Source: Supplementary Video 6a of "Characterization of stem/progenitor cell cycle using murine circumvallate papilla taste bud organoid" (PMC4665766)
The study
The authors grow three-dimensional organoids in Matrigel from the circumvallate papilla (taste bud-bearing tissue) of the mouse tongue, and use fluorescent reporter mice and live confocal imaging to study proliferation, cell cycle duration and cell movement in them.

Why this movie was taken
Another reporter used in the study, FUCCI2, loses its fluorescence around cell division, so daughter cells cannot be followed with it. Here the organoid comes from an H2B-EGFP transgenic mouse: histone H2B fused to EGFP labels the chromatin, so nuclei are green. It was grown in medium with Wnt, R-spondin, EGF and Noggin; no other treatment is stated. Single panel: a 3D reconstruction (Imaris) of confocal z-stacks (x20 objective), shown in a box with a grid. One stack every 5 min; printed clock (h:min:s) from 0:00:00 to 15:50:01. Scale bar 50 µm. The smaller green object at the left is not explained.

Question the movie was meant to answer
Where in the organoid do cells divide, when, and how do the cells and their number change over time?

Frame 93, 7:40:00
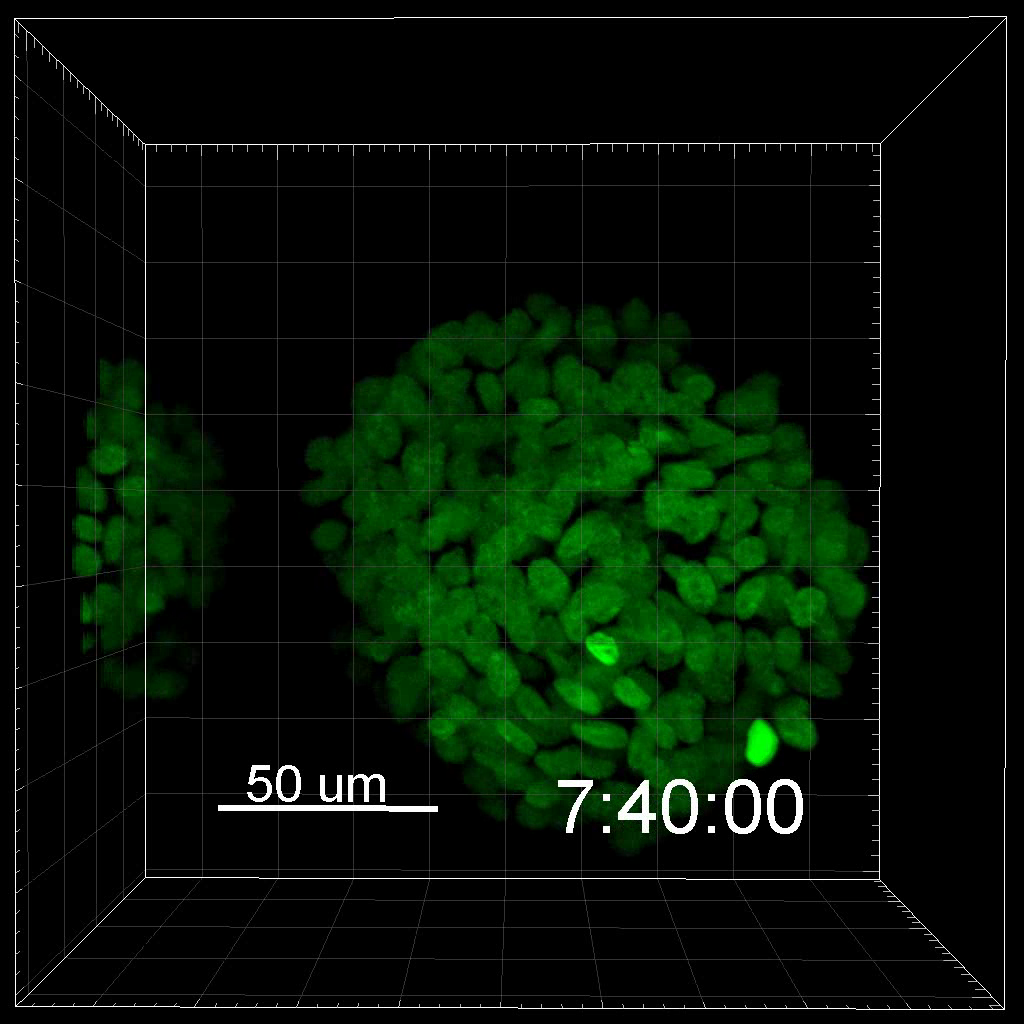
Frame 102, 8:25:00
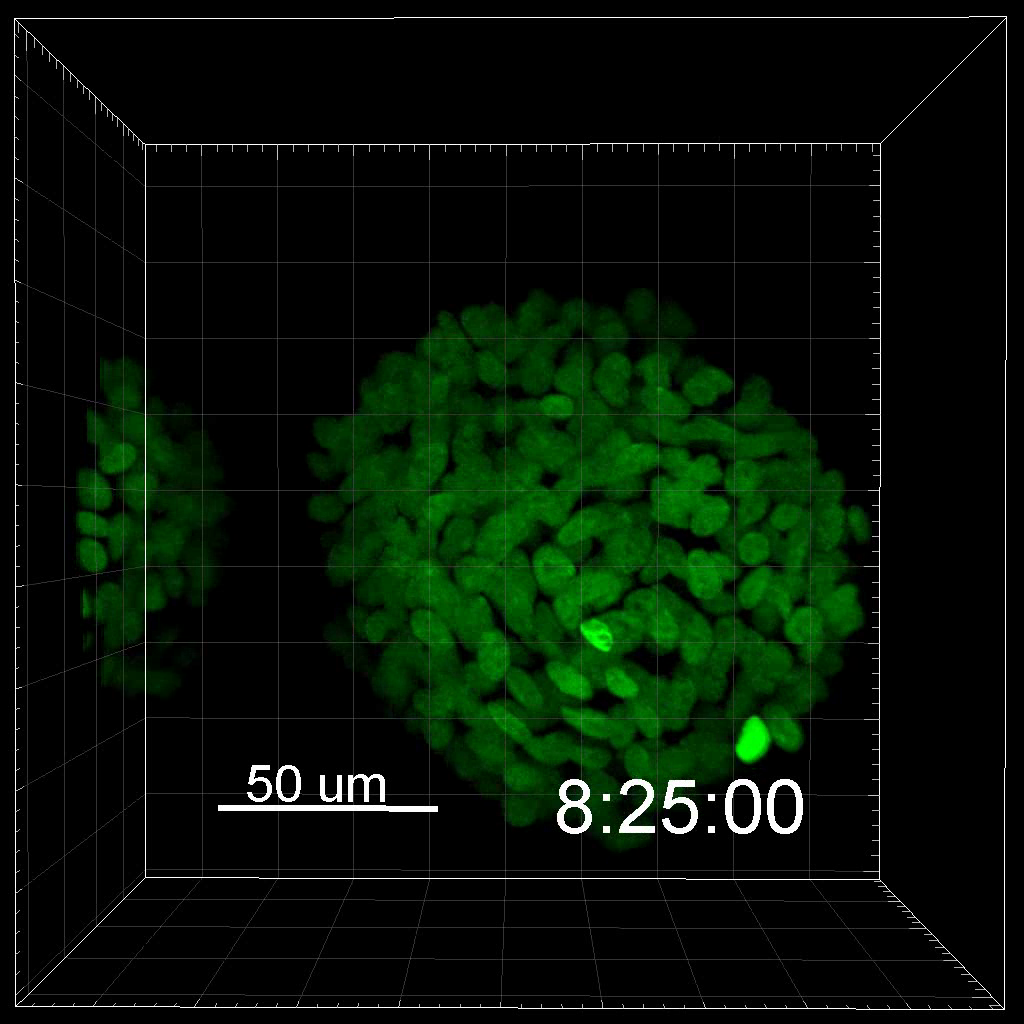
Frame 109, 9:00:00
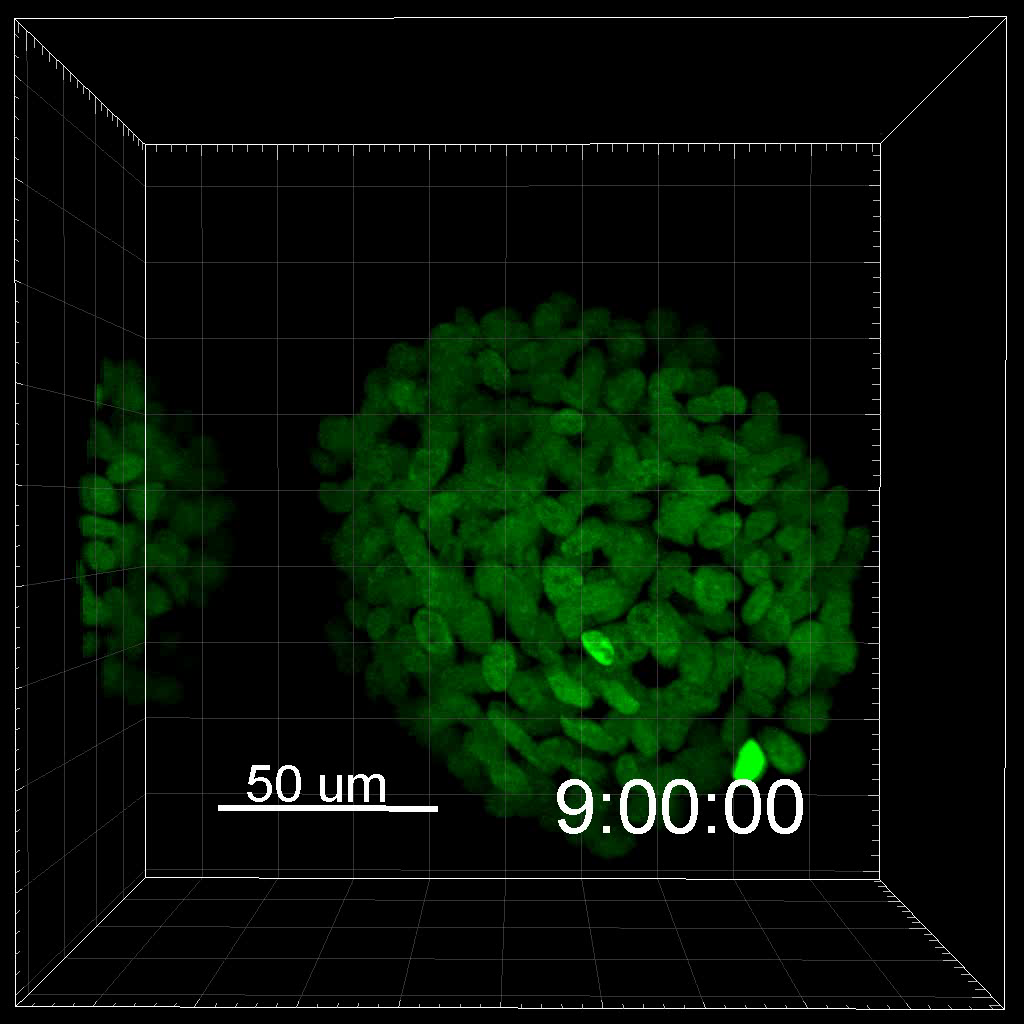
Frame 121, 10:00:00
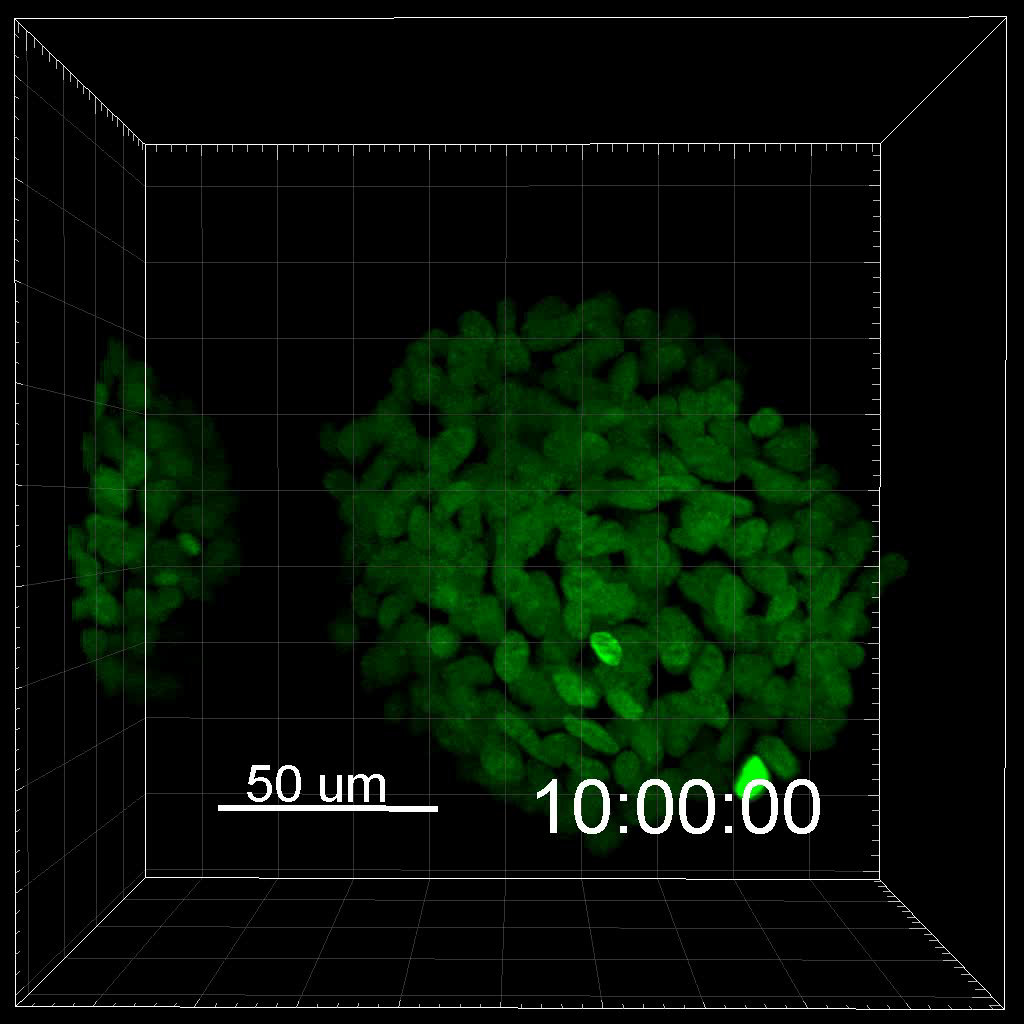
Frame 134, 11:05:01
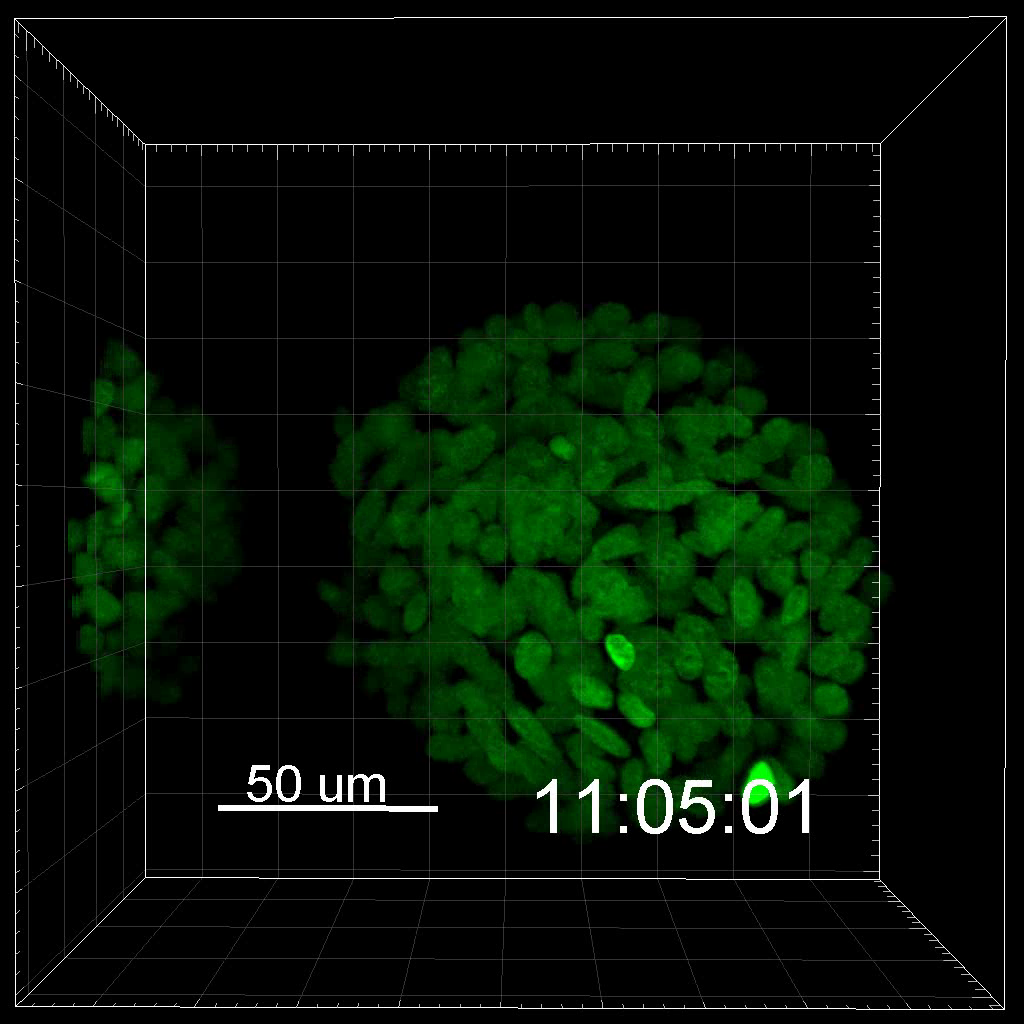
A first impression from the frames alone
Slow one-way rotation that starts around 8 h and builds to roughly 20-25 degrees. Seen: the line from the surviving mottled bright nucleus to the very bright edge nucleus keeps nearly the same direction until about 7:40. It then turns steadily clockwise as viewed, by roughly 20-25 degrees by 15:50 in my estimate from the contact sheets, while its length changes little. In the notes, upper cells move away from the smaller organoid, cells on the facing flank move toward the top and lower cells move toward the smaller organoid. All of these fit the same turn. The onset is therefore earlier than the 12:40 given in the summary. Known: some epithelial spheroids in matrix rotate persistently through cell traction on the basement membrane. Inference: this organoid may have switched from drifting to collective rotation; gel settling or a slow roll could look the same.

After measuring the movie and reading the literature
One taste organoid turns within near-still gel
One ball of mouse taste cells first turned slightly one way, then about 40 degrees the other way over 11 hours, with its core turning too, while most of the gel we could measure stayed put.

The tests that would settle the cause (beads all round, 3D tracks, myosin or integrin block) cannot be run here. What follows is one organoid, seen in two renderings of one recording.

That organoid does turn, and most of the gel that could be measured does not turn with it. I measured rotation by dense optical flow, removing translation; imposed turns of 0.2-1 degree were recovered within 1%. The organoid turns about 7-10 degrees anticlockwise between roughly 2 and 4.5 h, then clockwise from about 5.5-6 h. Mid-plane nuclei and unlabelled transmitted-light texture give the same curve. Clockwise turning runs at 4-5 degrees per hour, pauses between about 10 and 12.5 h and resumes, reaching 38-43 degrees. The bright pair alone gives 28. So the first reader's steady one-way onset at 8 h is wrong.

The core takes part, and shear is small. From the centre to about 50 um the angles are similar, but rim nuclei read lower, at worst less than half; edge bias and real slip are not separated. The paper says inner cells stay 'relatively fixed'. Here they are not fixed relative to the gel. In Video 4a, used for its tracking figure, the main body did not turn, which agrees with the paper.

Seven gel patches below the organoid turned by 2 degrees or less; one speck at its right edge turned 11, and the cropped neighbour reads about 6 degrees clockwise late. Stage or gel rotation of 40 degrees is excluded; local gel dragging is not. Active traction is likeliest but untested. The organoid also shifts sideways, though it turned when hardly shifting and paused while shifting. A late strand to the neighbour and a probable tilted axis leave rolling or pulling possible.

Of 4 other organoids opened, 1 turns as a whole (Video 1). The other 3 show no whole-body turn, but coarse sampling makes these nulls weak, since flow missed bud circulation visible by eye. Fig. 7a plots looped bud tracks without naming rotation; Fig. 8 shows no motion.

Rotation is already known in intestinal (the nearest), pancreatic and mammary organoids. I found none in taste organoids. What is left as new is modest: one multilayered organoid turning with its core, with a reversal and a pause.

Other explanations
1. Passive torque: rolling, or a tug from the neighbour. For: outline moves about 32 px (12 um; 137 px = 50 um) right in 6b during the turn and a strand-like contact appears late. Against: turning began hours before that contact was visible, and displacement and turning do not keep step (above). About 23%.
2. Gel, stage or camera rotation. For: the speck +11 deg, the small organoid about +6 deg late. Against: seven gel patches at 2 deg or less against 38-43 deg. Early translation (speck about +26 px by frame 18) is removed by the fit. About 4%.
3. Roll about another axis seen in projection. A tilted axis is likely, but the mid-plane slice shows the same in-plane turn. About 6% as the sole cause.
4. Only two nuclei moving, or growth shear. Rejected by dense flow and small shear. About 2%.

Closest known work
Nearest: PMC6514079 (opened): chicken intestinal organoids in Matrigel; most that do not migrate far rotate, some displace and fuse. Same: rotation, displacement, near neighbours. Left as new: mouse taste tissue, a multilayered body whose core also turns, a measured reversal and pause; all in one organoid.
PMC7903752 (opened): pancreas and cholangiocarcinoma organoids, uniform rotation of a monolayer tracked by nuclei; one neighbour rotates, the other does not. Differs: monolayer.
PMC10903482 (opened): mammary alveoli in collagen rotate persistently, up to 1 um/min; reversal in 5%. Differs: faster and persistent.
PMC4686989 (abstract only): model of coherent rotation in confinement.
PMC4665766 (opened): source; looped bud tracks.
Two searches aimed at taste organoids returned no report of rotation; the search covers only open titles and abstracts.

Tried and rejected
Pair line as sole measure: understates the turn (28 against 38-43 deg). Speck tracking by darkest point jumped to the organoid edge; replaced by template matching. First multi-movie flow run printed nothing; rerun on crops. Flow at 40-min spacing missed bud circulation visible by eye, so its nulls are weak. The text-excluding mask biases the centre; a symmetric disc was the check. The claim that core and rim turn strictly alike was narrowed because rim nuclei read lower.

